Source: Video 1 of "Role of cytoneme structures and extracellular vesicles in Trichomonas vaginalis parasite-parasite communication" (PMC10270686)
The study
The authors ask whether different strains of T. vaginalis, a single-celled flagellated parasite that is sexually transmitted, communicate with each other, and whether this affects how the parasites behave and attach to host cells. They compare strains that adhere poorly or strongly to host cells, using light microscopy, scanning electron microscopy, co-culture and attachment assays.

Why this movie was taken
It is part of the first, basic description of the living parasites. It is a single-panel, greyscale, transmitted-light-type view with no visible fluorescent marker. The strain, medium and exact optics are not stated for this movie, and no treatment is mentioned. The printed clock runs from 00:00 to 02:40 min (read as minutes:seconds, probably about 1 s per distinct frame; some frames are repeats). The printed scale bar is 20 µm; elsewhere the paper gives parasites as 10–15 µm in diameter, so absolute sizes should be treated with caution.

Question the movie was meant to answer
What does the surface of live T. vaginalis cells look like, and what, if anything, changes over a few minutes?

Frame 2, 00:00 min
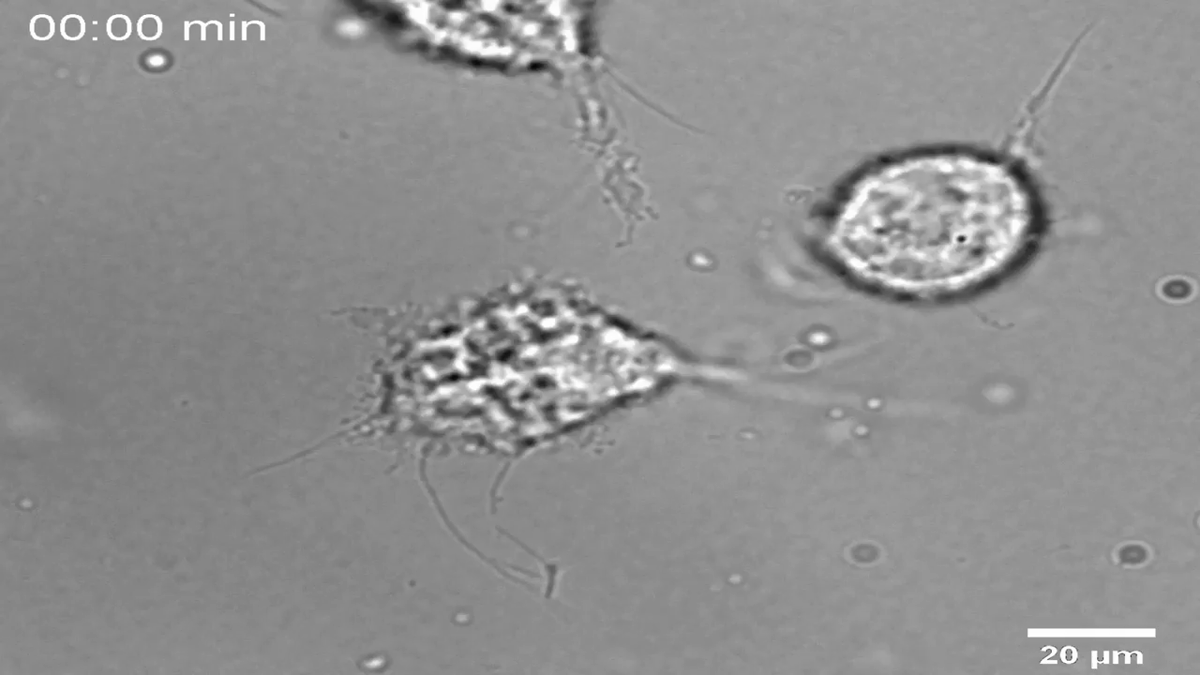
Trichomonas vaginalis is a flagellated parasite that lives on the urogenital epithelium. From other work, four free anterior flagella and a fifth, recurrent flagellum along an undulating membrane drive swimming. A microtubule rod, the axostyle, runs the length of the cell and projects at the rear, and actin remodelling lets the cell flatten and turn amoeboid on a surface. The plasma membrane is where parasites meet host cells and each other, so the movie asks whether it is smooth or carries extensions, and whether those change within minutes.

The three parasites visible here, one only partly in view, already differ. The central cell is tapered, its margin fringed with short irregular projections, and several long, thin threads leave its broad end, so its membrane is extensively drawn out. The neighbour is rounder and smoother-edged but carries a tapering process; blurred arcs at its opposite, pointed end are probably beating flagella. The partly visible cell bears a ragged, knobbly process and a separate fine thread.

Some threads could be flagella, and others actin-based protrusions or retraction fibres left by adhesion; a still, unlabelled image cannot separate these. Granular cytoplasm probably reflects hydrogenosomes and vacuoles. No thread clearly bridges two cells yet.

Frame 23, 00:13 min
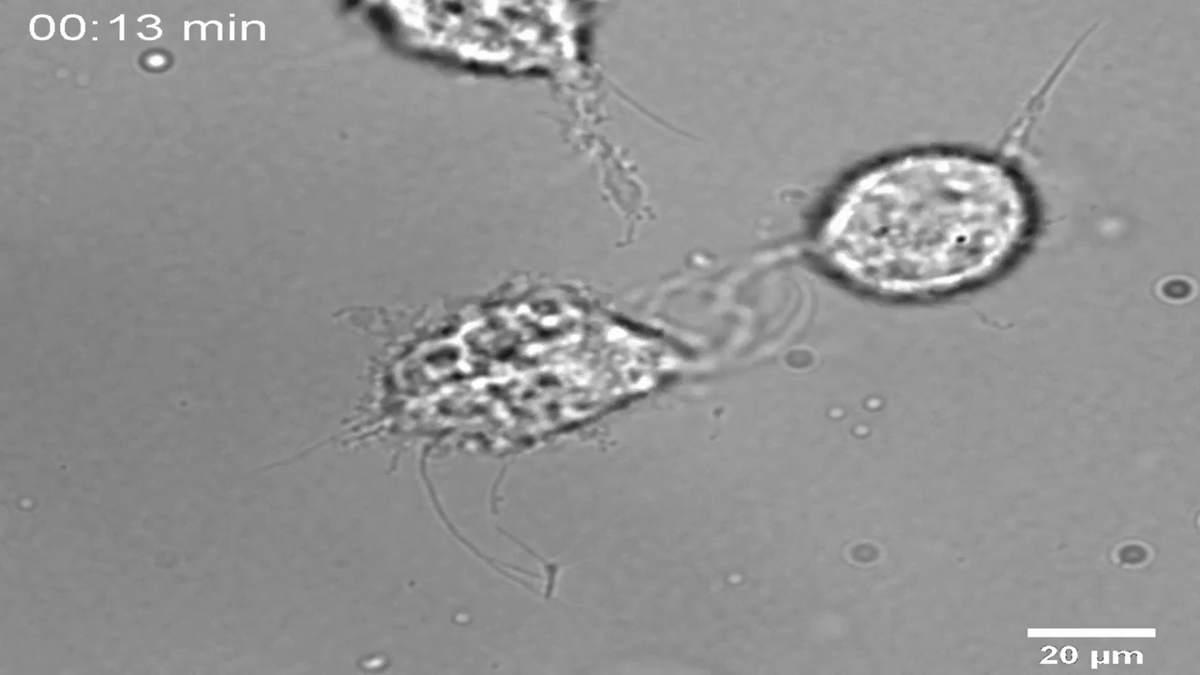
The two facing parasites are beating their anterior flagella without swimming. Long filaments from their pointed ends change shape within about two seconds: those of the central cell start extended, then bend back, curl into loops and straighten again, while its neighbour's sweep through the same gap. This fast, reversible bending fits dynein-driven axonemes and marks the facing tips as the anterior ends. Their flagella overlap repeatedly, but they separate around 11 s before overlapping again, so this looks like intermittent crossing or touching, with no lasting bridge shown.

Both bodies stay almost in place, so they are probably anchored to the surface strongly enough to resist flagellar thrust. The threads at the central cell's broad end and the ragged process of the partly visible cell barely move, which weakens the earlier idea that they might be flagella. They are more likely substrate-attached membrane protrusions or retraction fibres. The neighbour's tapering process is equally still, and could be an axostyle-supported tip or an adhesive tether.

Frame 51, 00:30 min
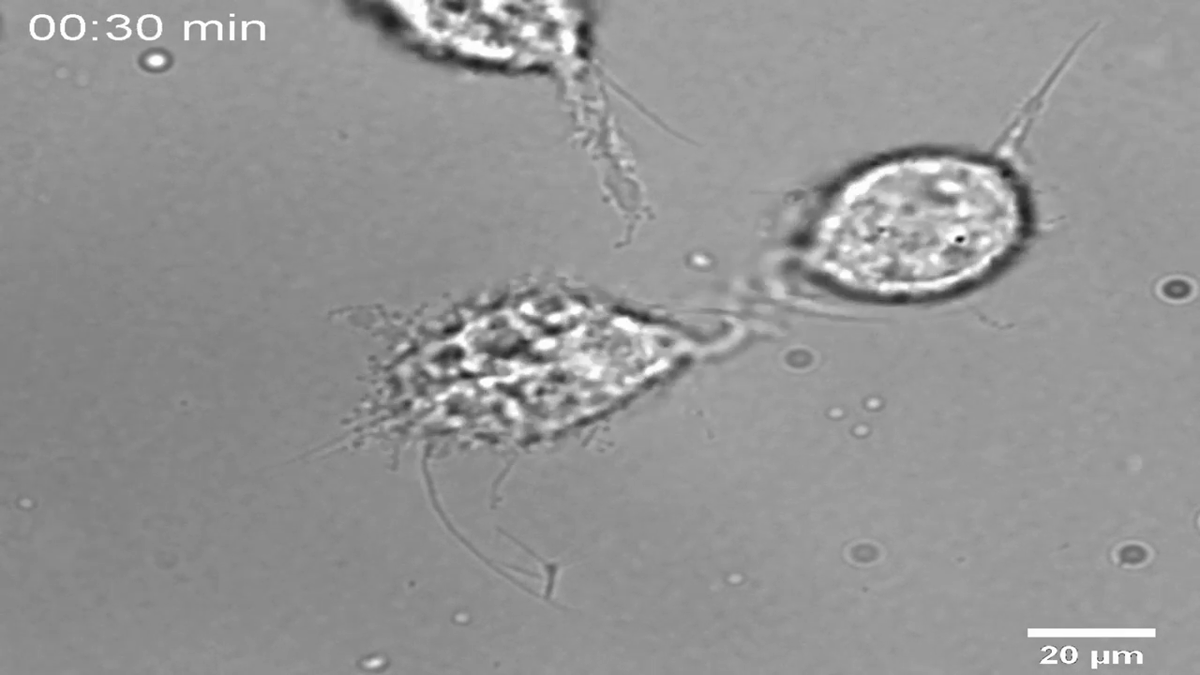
Both parasites keep beating their anterior flagella without swimming, and late in this interval the two bodies begin to draw together. Around 16 s the flagella of each cell are curled into loops, by 22 s they reach across the gap and cross, and at 25 s one of the neighbour's swings back in a hook. From 26 s the bundles meet in every successive second, though the points of overlap keep changing.

Over 26-30 s the neighbour moves about 2 µm forward on the printed scale and the central cell moves more than 1 µm toward it. Brief joins at 14 and 21 s are accompanied by smaller shifts. Because both cells approach while their flagella are entangled, a mutual pull through the flagella is the likeliest cause, although each cell's own thrust is not excluded.

As the neighbour's rear margin draws in, short fine fibres appear beside it, and the far tip of its tapering process stays put while the base follows the body. That favours an adhesive tether over a free axostyle tip; the fibres are probably retraction fibres. The central cell's long threads and the partly visible cell's process largely hold their shape.

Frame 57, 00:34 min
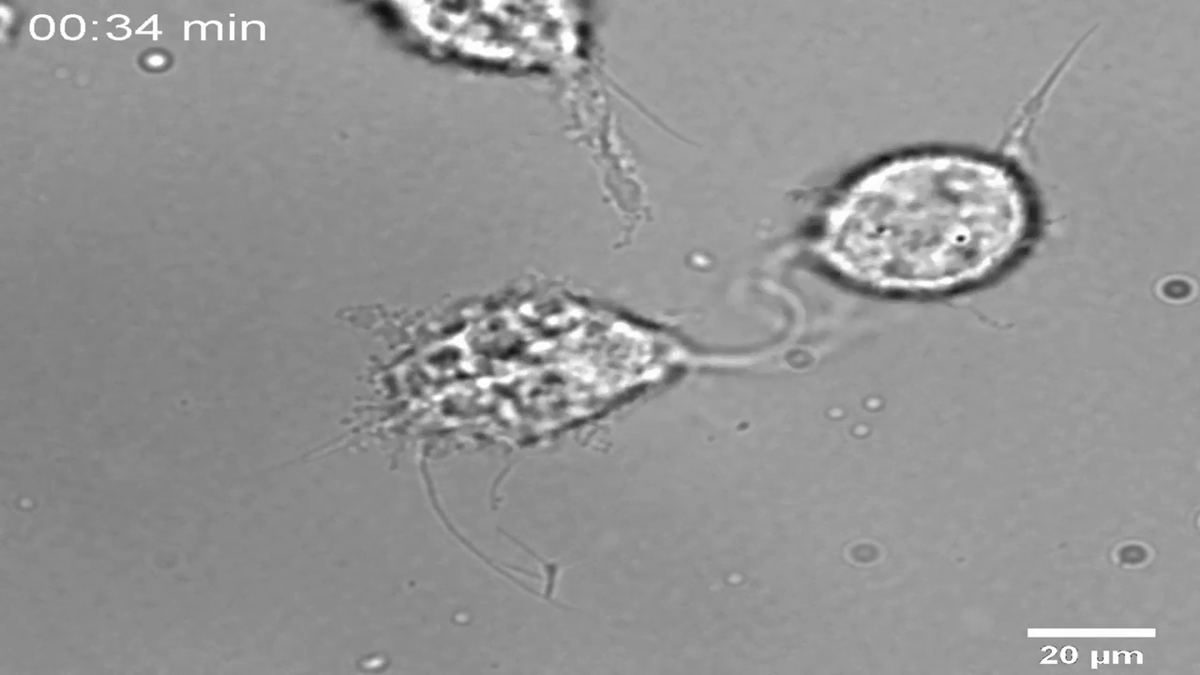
The two entangled parasites are held close together until 33 s and then spring apart. At 31 s their anterior flagella meet in the gap. By 32 s the central cell's curl into a loop while its neighbour's reach straight across toward it, and at 33 s they tangle again. By 34 s the tangle has opened, and the central cell's flagella unroll into a long hook that curves up toward the neighbour's tip. Such complete reshaping each second fits axonemal bending, so the cells stay engaged through shifting contacts rather than one fixed link.

The bodies report the load. Through 30-33 s both sit more than 1 µm nearer each other than at 25 s; between 33 and 34 s the neighbour moves back about 1.3 µm and the central cell about half to two-thirds as far, so the gap widens by roughly 2 µm on the printed scale. Opposite, simultaneous recoil fits release of a pull carried by the entangled flagella and resisted by each cell's anchorage. A simultaneous change of thrust in both cells is possible but less simple.

The neighbour's rear margin again covers part of the fibre exposed earlier, and its tether tip stays fixed. The central cell's rear threads show little change in these few seconds.

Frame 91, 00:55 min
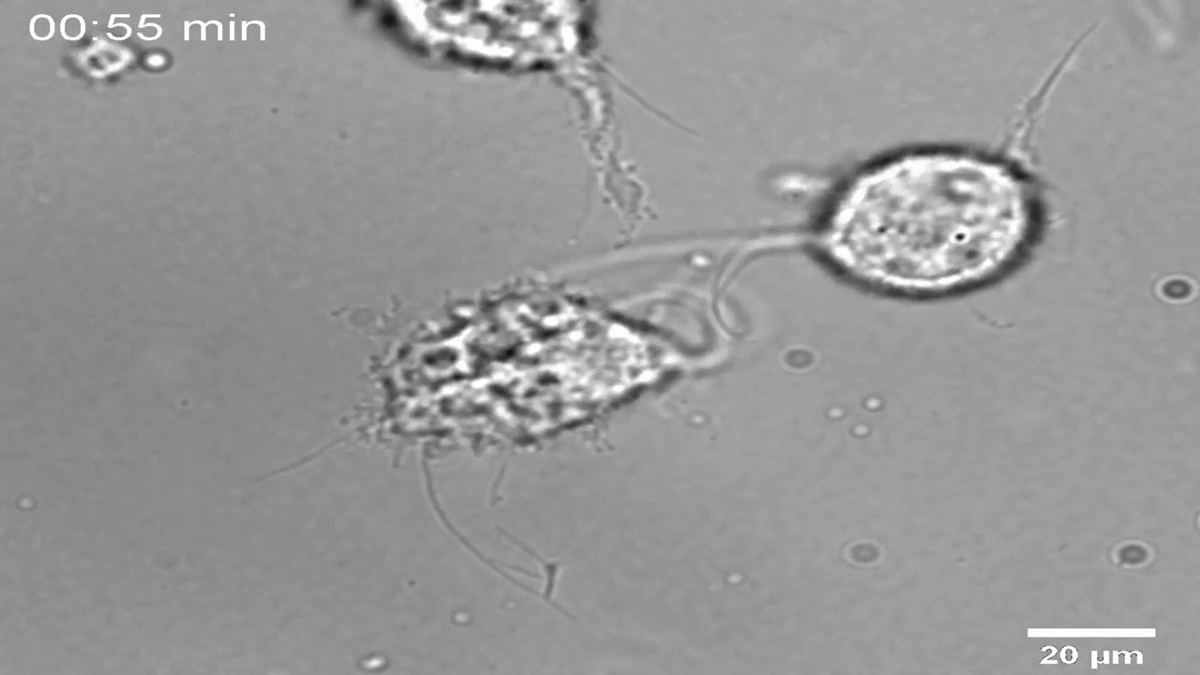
The two bodies relax after the long entanglement, and a flexible structure appears on the neighbour. At 35 s the flagella are apart, yet the cells still sit about 2 µm closer than their resting distance; they drift back by 44 s. Fast partial recoil followed by slow relaxation suggests viscoelastic attachments or cell bodies. New joins at 50 and 53 s again bring both cells forward together. The flagella are clearly apart at 44 s and pass each other loosely at 47-48 s without drawing the cells together; at 55 s one of the neighbour's reaches alongside the central cell's body.

Beside the neighbour's flagellated end, a bright, out-of-focus body appears at 40 s near a short fine projection that was already there. It is nearly absent at 42 and 46 s, and from second to second it swings from one side of that projection to the other; by 55 s it is elongated and lobed. Movement this quick suits a flexible appendage stirred by the beat, such as a raised fold of undulating membrane, a tethered vesicle or captured debris, better than a slowly growing bleb.

The partly visible cell's process gathers at its base from a ragged sheet into a narrower, brighter strand while its tip stays put. Membrane contraction, tension or a local change in height could do this.

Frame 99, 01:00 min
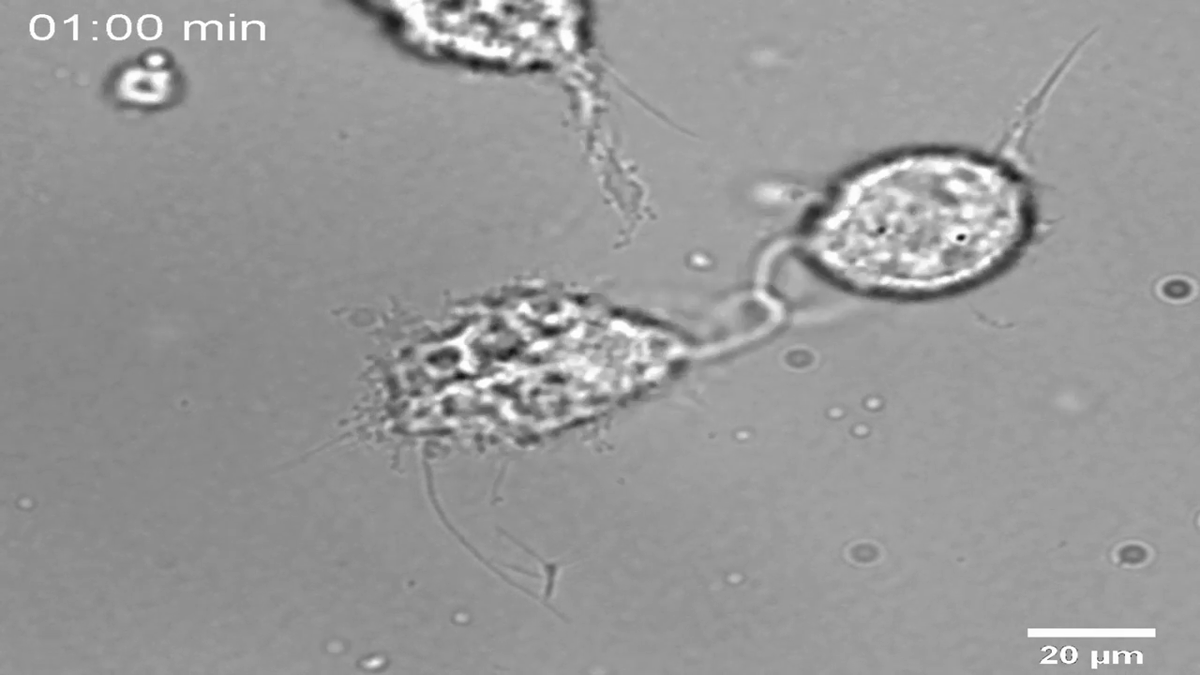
The two parasites' flagella separate, meet and then hook together within about three seconds, and only the hooked state draws both cells together. At 57 s the neighbour's flagella are folded back against its own anterior end, while the central cell's extend into the gap. At 58 s the positions reverse: the neighbour reaches forward and the central cell's curl back around its own tip. They overlap loosely at 59 s, and at 60 s the two bundles cross at a sharp bend, as if hooked.

Two kinds of movement can be told apart. At 58 s the neighbour alone moves forward, by a little under 1 µm on the printed scale, with no strand joining the cells, so its own stroke can move it. Loose overlap at 59 s leaves both cells near rest. At 60 s both advance by roughly 1 µm each in the same second, which favours a pull through the hooked flagella. The hook could be mechanical or weakly adhesive; the neighbour's rear fibres are exposed while its tether tip stays fixed.

The bright body beside its anterior end changes outline each second, probably flexing in the flow while attached. The central cell's fringe as a whole is little changed.

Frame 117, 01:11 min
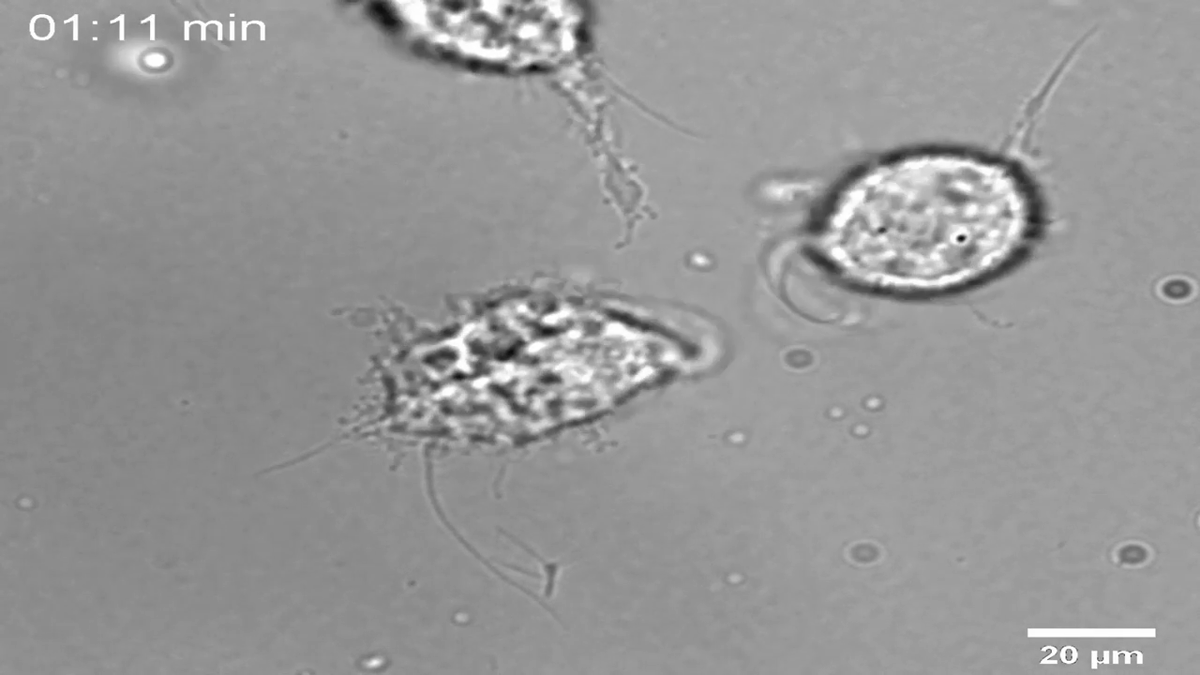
The hooked flagella let go, re-engage and let go again, and both cells advance and relax with them. They are still crossed at 61 s, but by 63 s the neighbour's bundle has swung straight out while the central cell's curls back around its own tip. A thick strand rejoins the tips at 64 s. At 65 s the neighbour's bundle splays, with long filaments along the central cell's flank and others bent beneath its own body, showing that flagella of one cell can take different shapes at the same moment. They tangle again at 69 s, then both sets are folded back and clearly apart at 71 s.

The bodies are about 2 µm closer through the 60-64 s engagement, nearly 3 µm closer at 69 s, and close to rest at 71 s, with both cells contributing. Such matched movement is expected of a mutual pull, and the repeated release shows that the hold is temporary.

Slower changes appear at the central cell's rear. Its short thread loses the small knob near its tip by 68 s and looks slightly shorter. The far part of its long curved thread, which lay beside a stationary Y-shaped strand, begins to swing away from it, so that end is probably free rather than glued down. The neighbour's bright flank body and tether persist.

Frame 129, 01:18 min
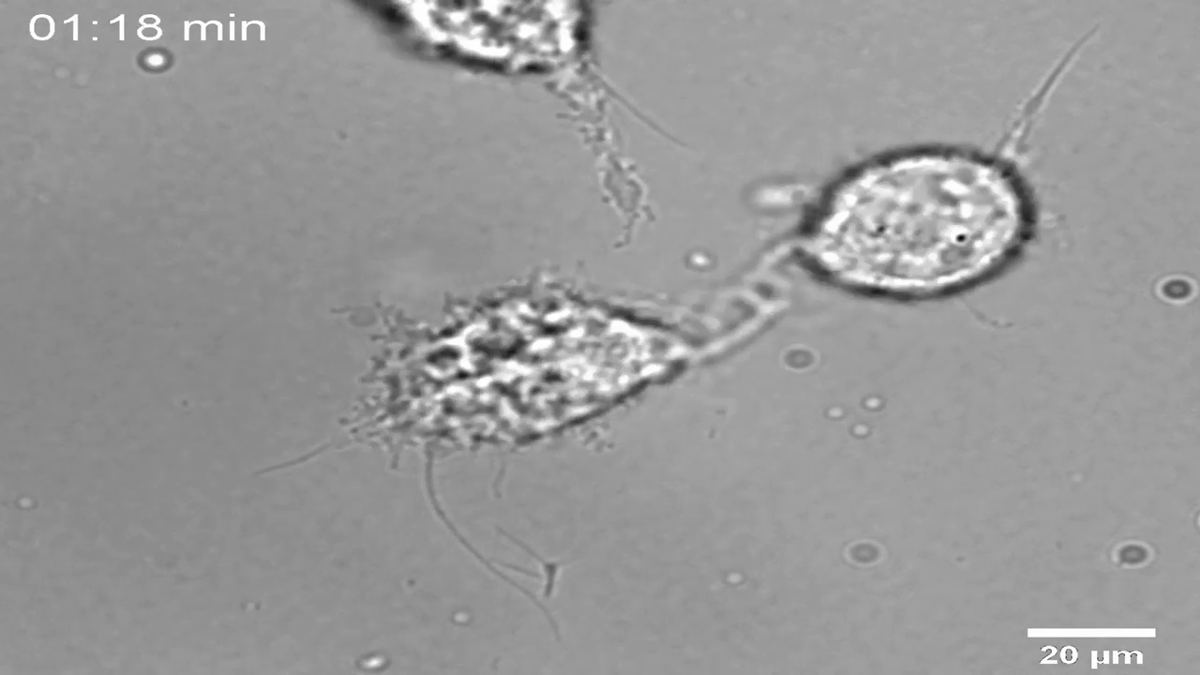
The flagella of the two parasites engage again, ending in their most ordered overlap so far. From fully apart at 71 s, they overlap by 72 s. At 74 s the central cell thrusts some flagella straight out while another hooks back, and at 76 s it curls its bundle around its own tip as the neighbour's reach forward. By 77 s the neighbour's stretch across the gap through the central cell's loop, and at 78 s the bundles form a ladder-like pattern between the two anterior tips. The "rungs" are probably crossing points of two wavy, interlaced bundles; true cross-links would have to persist while the flagella kept beating.

The kind of contact matters more than its extent. With the broad but loose overlap at 77 s both bodies are at rest, whereas one second later, with a continuous band between the tips, the neighbour has moved forward by about 1.3 µm and the central cell toward it by somewhat less. A smaller paired movement accompanies the contact at 73 s. This fits tension passing through tightly engaged flagella.

The neighbour's bright flank body and tether persist. The far end of the central cell's long curved rear thread now bends away from the stationary strand beside it.

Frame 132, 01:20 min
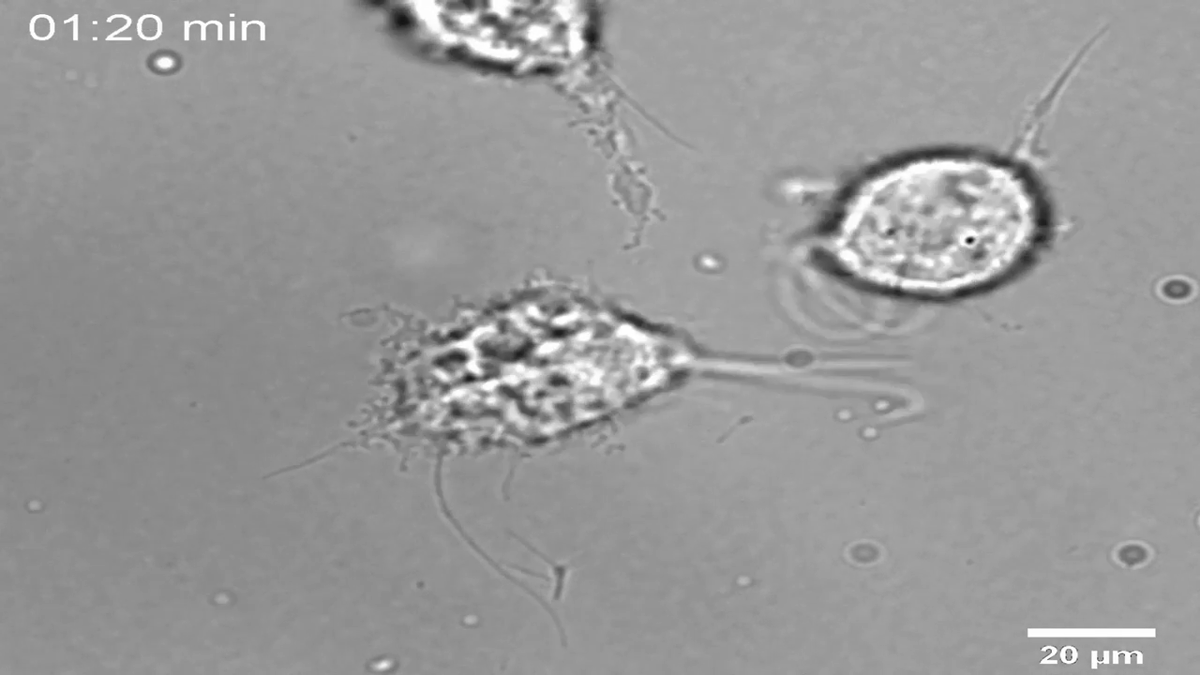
The two parasites' flagella come fully apart, and both bodies recoil. At 79 s the ladder has collapsed to a kinked crossing and the cells are drawn closest, nearly 3 µm nearer than at rest; by 80 s the gap is clear. The central cell's flagella now point straight out past its neighbour, one ending in a hook, while the neighbour's fold beneath its own body in several separate arcs, consistent with the four anterior flagella known for this species. No strand remains between the cells, so the ladder was probably interlaced waves rather than stable cross-links.

The whole field shifts at this moment, but measured against debris fixed to the substrate the neighbour still moves back about 1.5 µm and the central cell retreats from it by a little under 1 µm. Recoil of both cells at the moment of release fits a pull carried by the flagella and balanced by their attachments. Any hold was weak or tangled enough for ongoing flagellar bending to undo within a second.

The neighbour's bright flank body and tether persist, as do the central cell's fringe and rear threads, so these structures change far more slowly than the flagella.

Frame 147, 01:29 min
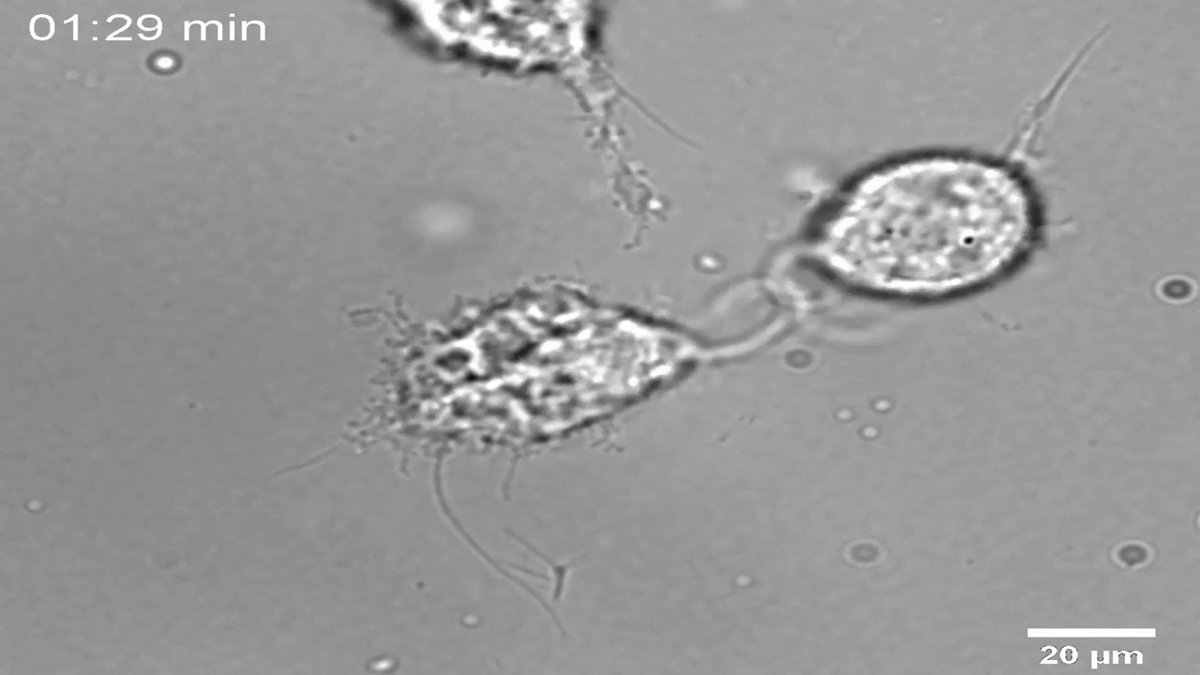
The two parasites re-engage within two seconds, and a growing entanglement then draws them together. By 82 s a straight strand joins the two anterior tips, while other flagella of the central cell curl back over its flank, and both cells move forward. It does not last: at 83 s the central cell's bundle rises in a hook, the neighbour's folds back, and the bodies relax. At 84 s the neighbour reaches straight out past the central cell's curled loops while two of its flagella sweep the other way. From 86 s the bundles meet in each successive second, forming a chain-like pattern at 87-88 s and a simpler crossing by 89 s.

Over 86-89 s the combined approach grows from about 1 to 2.5 µm on the printed scale, with the neighbour leading and the central cell following. Progressive shortening of the gap as tangling tightens suits a pull by bending flagella better than independent swimming strokes. The changing pattern still argues against fixed cross-links.

The neighbour's bright flank body changes within seconds from an elongated form to a rounder, blurrier one higher on the flank, while a second small body passes beside it. It is probably flexing out of focus. The tether and the central cell's rear threads persist.

